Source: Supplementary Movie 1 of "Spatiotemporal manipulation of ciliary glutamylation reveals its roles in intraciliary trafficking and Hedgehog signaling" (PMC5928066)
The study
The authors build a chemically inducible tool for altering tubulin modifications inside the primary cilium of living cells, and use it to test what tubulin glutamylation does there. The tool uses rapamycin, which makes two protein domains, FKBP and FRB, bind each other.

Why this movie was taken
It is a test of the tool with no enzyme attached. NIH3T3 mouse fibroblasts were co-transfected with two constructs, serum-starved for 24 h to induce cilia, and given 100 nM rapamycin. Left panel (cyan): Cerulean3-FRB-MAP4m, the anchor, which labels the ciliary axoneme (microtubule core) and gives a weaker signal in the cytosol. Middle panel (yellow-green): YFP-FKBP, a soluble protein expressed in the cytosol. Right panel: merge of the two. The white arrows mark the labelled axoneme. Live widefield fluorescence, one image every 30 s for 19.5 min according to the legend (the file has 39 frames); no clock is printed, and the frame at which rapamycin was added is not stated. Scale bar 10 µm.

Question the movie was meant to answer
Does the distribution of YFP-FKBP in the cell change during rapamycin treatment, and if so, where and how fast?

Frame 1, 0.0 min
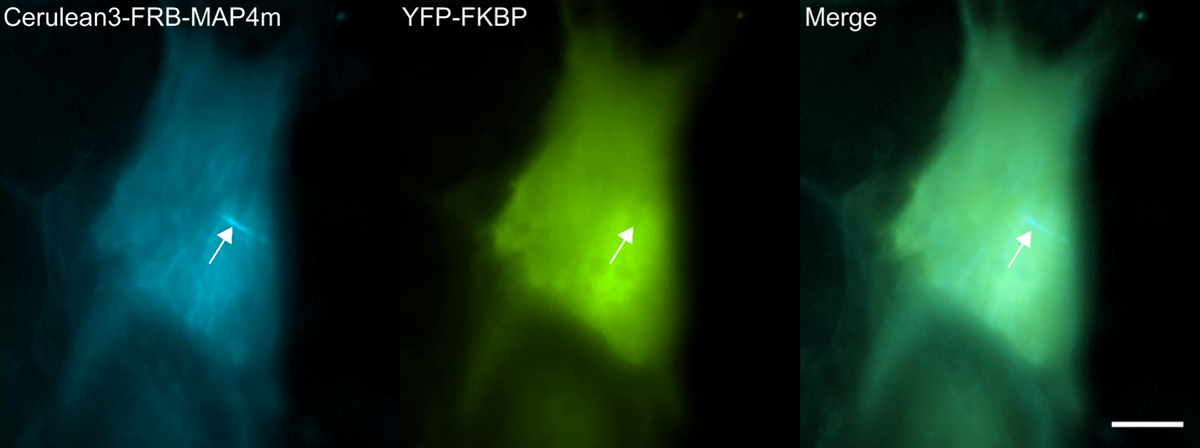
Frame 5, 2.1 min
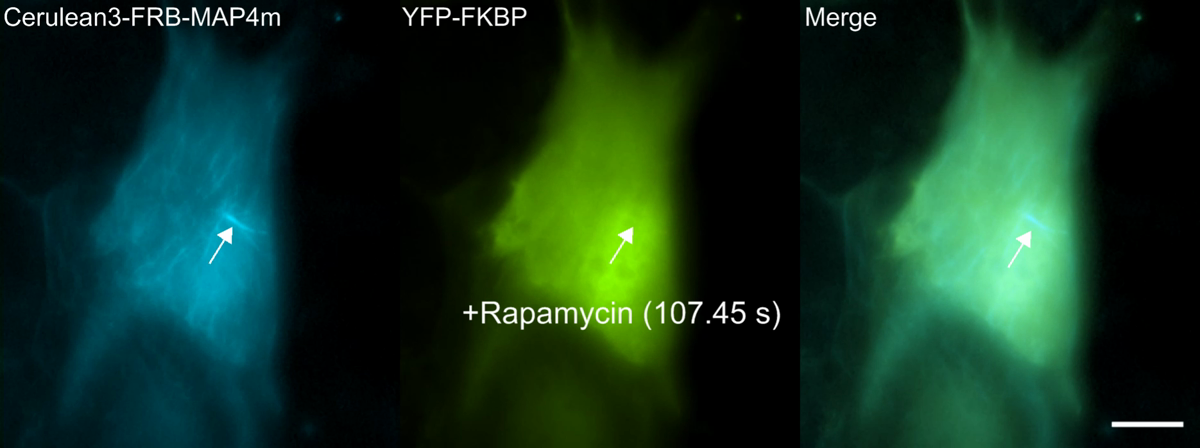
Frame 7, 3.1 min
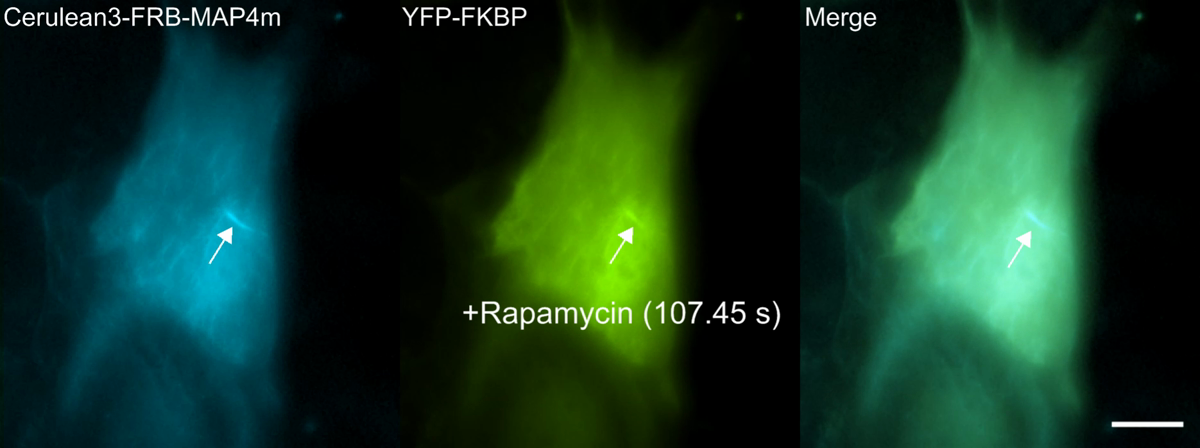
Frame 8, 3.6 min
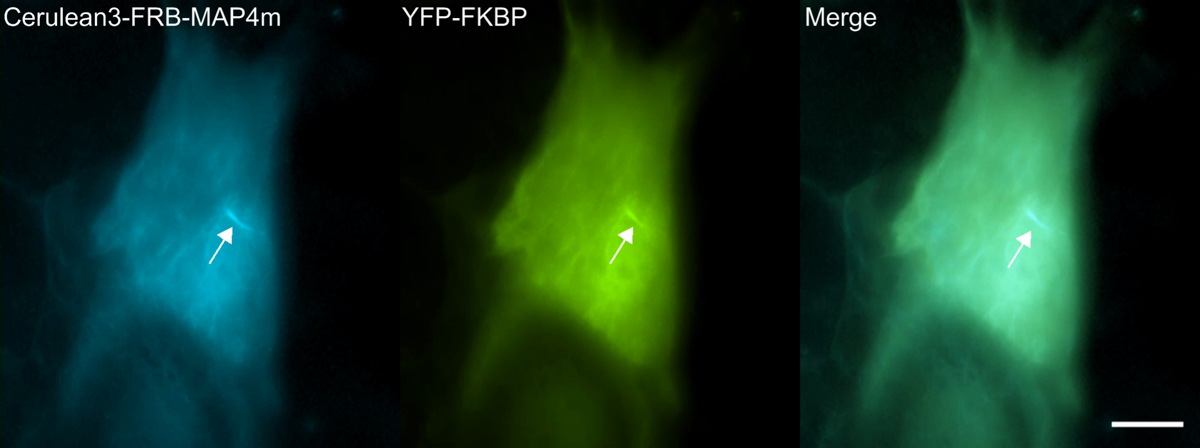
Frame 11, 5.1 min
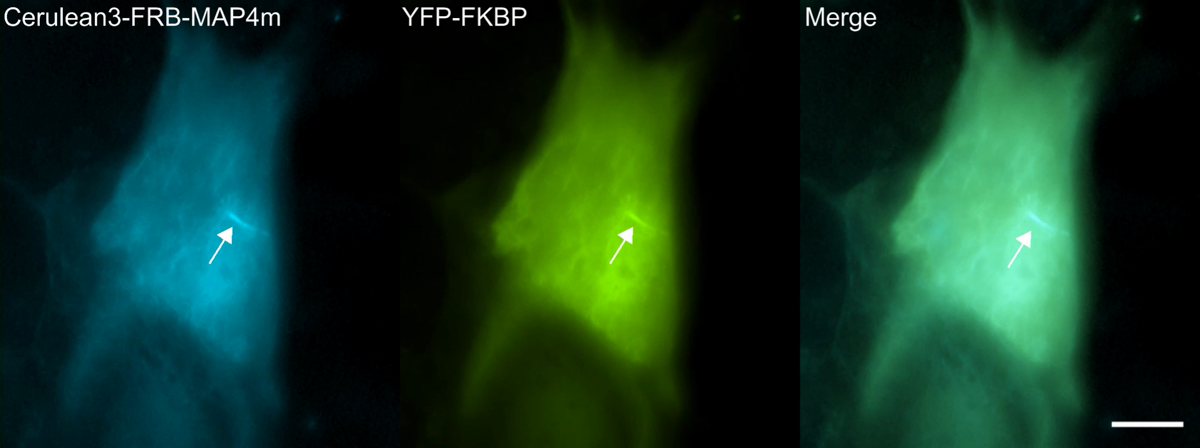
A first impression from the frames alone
YFP-FKBP is captured on cytoplasmic fibres in the same minute as on the axoneme. Seen: YFP-FKBP is nearly smooth before the drug. By 2.6-3.1 min it outlines fine streaks in the cell body as well as the ciliary line, and the streaks persist. Notes: they come to match the anchor's fibres, which do not sharpen in parallel. Inference: Cerulean3-FRB-MAP4m on cytoplasmic microtubules also captures the partner, so the tool is enriched in the cilium but not confined to it. An attached enzyme could therefore be held near non-ciliary microtubules. The focus change near drug addition is the main competing explanation.

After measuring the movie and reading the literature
Cilium-targeting tool also grabs its partner outside cilia
In one cell, adding rapamycin made the soluble partner protein stick not only to the cilium but, at about the same time, to the anchor's faint fibres in the cell body, and in a second cell the enzyme-carrying version also collected at anchor-rich sites outside the cilium.

First, what is missing. No movie has vehicle, an anchor without FRB, a tubulin label or nocodazole, and the supplementary figure images could not be viewed. Each movie is one cell.

The tool is meant to bring a protein from the cytosol to the ciliary axoneme. In this cell it does, and it also brings it to the anchor's fibres in the cell body. Before rapamycin the anchor already marks fine fibres, while YFP-FKBP shows mainly holes and edge ruffles. The printed addition time is 107.45 s. Between frames 4 and 8 the fine pattern of cytoplasmic YFP comes to match the anchor: correlation goes from 0.44 to 0.79 and stays near 0.8, with cilium, arrow and text excluded. It rises in 43 of 45 blocks. Half-rise is 151 s in cytoplasm and 157-169 s on the cilium, not separable at 30 s sampling.

Refocusing is the serious rival, and two results favour it. The anchor sharpens for one frame, frame 5, in Movies 1 and 3, and in Movie 3 the texture correlation is already partly up there, a frame before the label. Blurring the later YFP also moves its slope part of the way back. But anchor contrast returns to baseline at frame 6 while YFP keeps the new pattern, and the blur barely lowers the correlation (0.77 to 0.72).

Capture outside the cilium is seen in 2 of 2 rapamycin movies with visible cytoplasm, and in 2 of 3 dimeriser movies, Movie 2 being inconclusive. In Movie 3 the cargo is the deglutamylase: outside the cilium, away from bright bodies, correlation rises from 0.13 to 0.47, and contrast on bright bodies doubles. Those bodies are probably not microtubules. Movie 4 shows only the cilium.

Microtubule identity is inferred: the anchor alone forms a radial array at the cilium base, and Fig. 1b shows YFP on fibres after rapamycin in another cell.

The paper acknowledges weak cytosolic anchor and reports cytosolic glutamylation unchanged after 30 min. So the first reader's warning is supported as to where the cargo goes, while an effect on cytosolic tubulin is untested here and, by the authors' account, not found. The group's review describes the anchor as consistently axonemal.

That cargo follows its anchor is expected, so this is a new case of a known kind. Its value is a caution about what confers specificity. The next test is enzyme and glutamylation on cytoplasmic fibres in the same cells, with vehicle and nocodazole.

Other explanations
Focus change or disturbance at drug addition (about 6%). For: frame 5 anchor sharpening in Movies 1 and 3, and in Movie 3 a partial rise before the label; blurring the post-drug YFP by 3 px lowers its slope on the anchor from 0.61 to 0.43, part of the way to the pre-drug 0.31. Against: that blur lowers r only from 0.77 to 0.72, not to 0.44; anchor contrast is back to baseline from frame 6 while YFP goes on rising and stays up; the weight on the pre-drug YFP pattern falls from 1.0 to about 0.5 while that on the anchor rises from 0 to 0.5. Gaussian blur is only a rough model of defocus and a focal shift in YFP alone is not strictly excluded. The frame-difference bump at frames 4-8 is partly the label appearing and disappearing, so it is not good evidence for focus.
Cerulean bleed-through (under 2%): constant bleed-through would show the ridges before the drug.
Rapamycin altering microtubules or the anchor (under 3%): anchor ridge contrast unchanged at frame 8.
Fibres that are not microtubules, or membranes and aggregates (about 10% for Movie 1). In Movie 3 the bright bodies are probably aggregates or vesicles, so that movie supports capture outside the cilium, not capture on microtubules.
Thickness or organelle exclusion: explains baseline correlation, not the step.

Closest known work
Nearest: PMC5928066 (source, opened in parts): same constructs, axonemal capture measured, weak cytosolic anchor acknowledged, cytosolic glutamylation reported unchanged; off-cilium capture visible in Fig. 1b but unreported in what was read. PMC7970040 (same group's review, opened in parts): anchor 'consistently localized to the ciliary axoneme', enzyme acting 'without affecting other glutamylated microtubules'. PMC12084555 (opened in parts): same enzyme recruited to centrosomes by CEP170C; cytosolic glutamylation unchanged; different anchor. PMC10486571 (abstract only): centriolar recruitment with an effect independent of rapamycin; different system. General knowledge, not tested here: FKBP cargo goes wherever its FRB anchor is, and MAP4 binds microtubules generally. Left as new: the measurement of off-cilium capture in Movies 1 and 3 and its timing against the cilium.

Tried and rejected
Two early cilium measurements failed: an empty mask and a fixed mask through which the cilium drifted, giving meaningless Y/C ratios and a half-time of 234 s for YFP; replaced by an arrow-masked filter that follows the cilium. A rough sum put captured YFP on the top 10% of cytoplasmic ridges at about 4 times that on the cilium; it depends on thresholds and widefield blur and is not claimed. Movie 3 half-rises (123-135 s outside, 146 s cilium, from frame 1 at 30 s per frame) lie before or at the printed addition time and under one frame apart; no order or delay is claimed from them. Movie 3 has 36 frames, more than its legend's 12.5 min at 30 s gives, so its clock is uncertain.

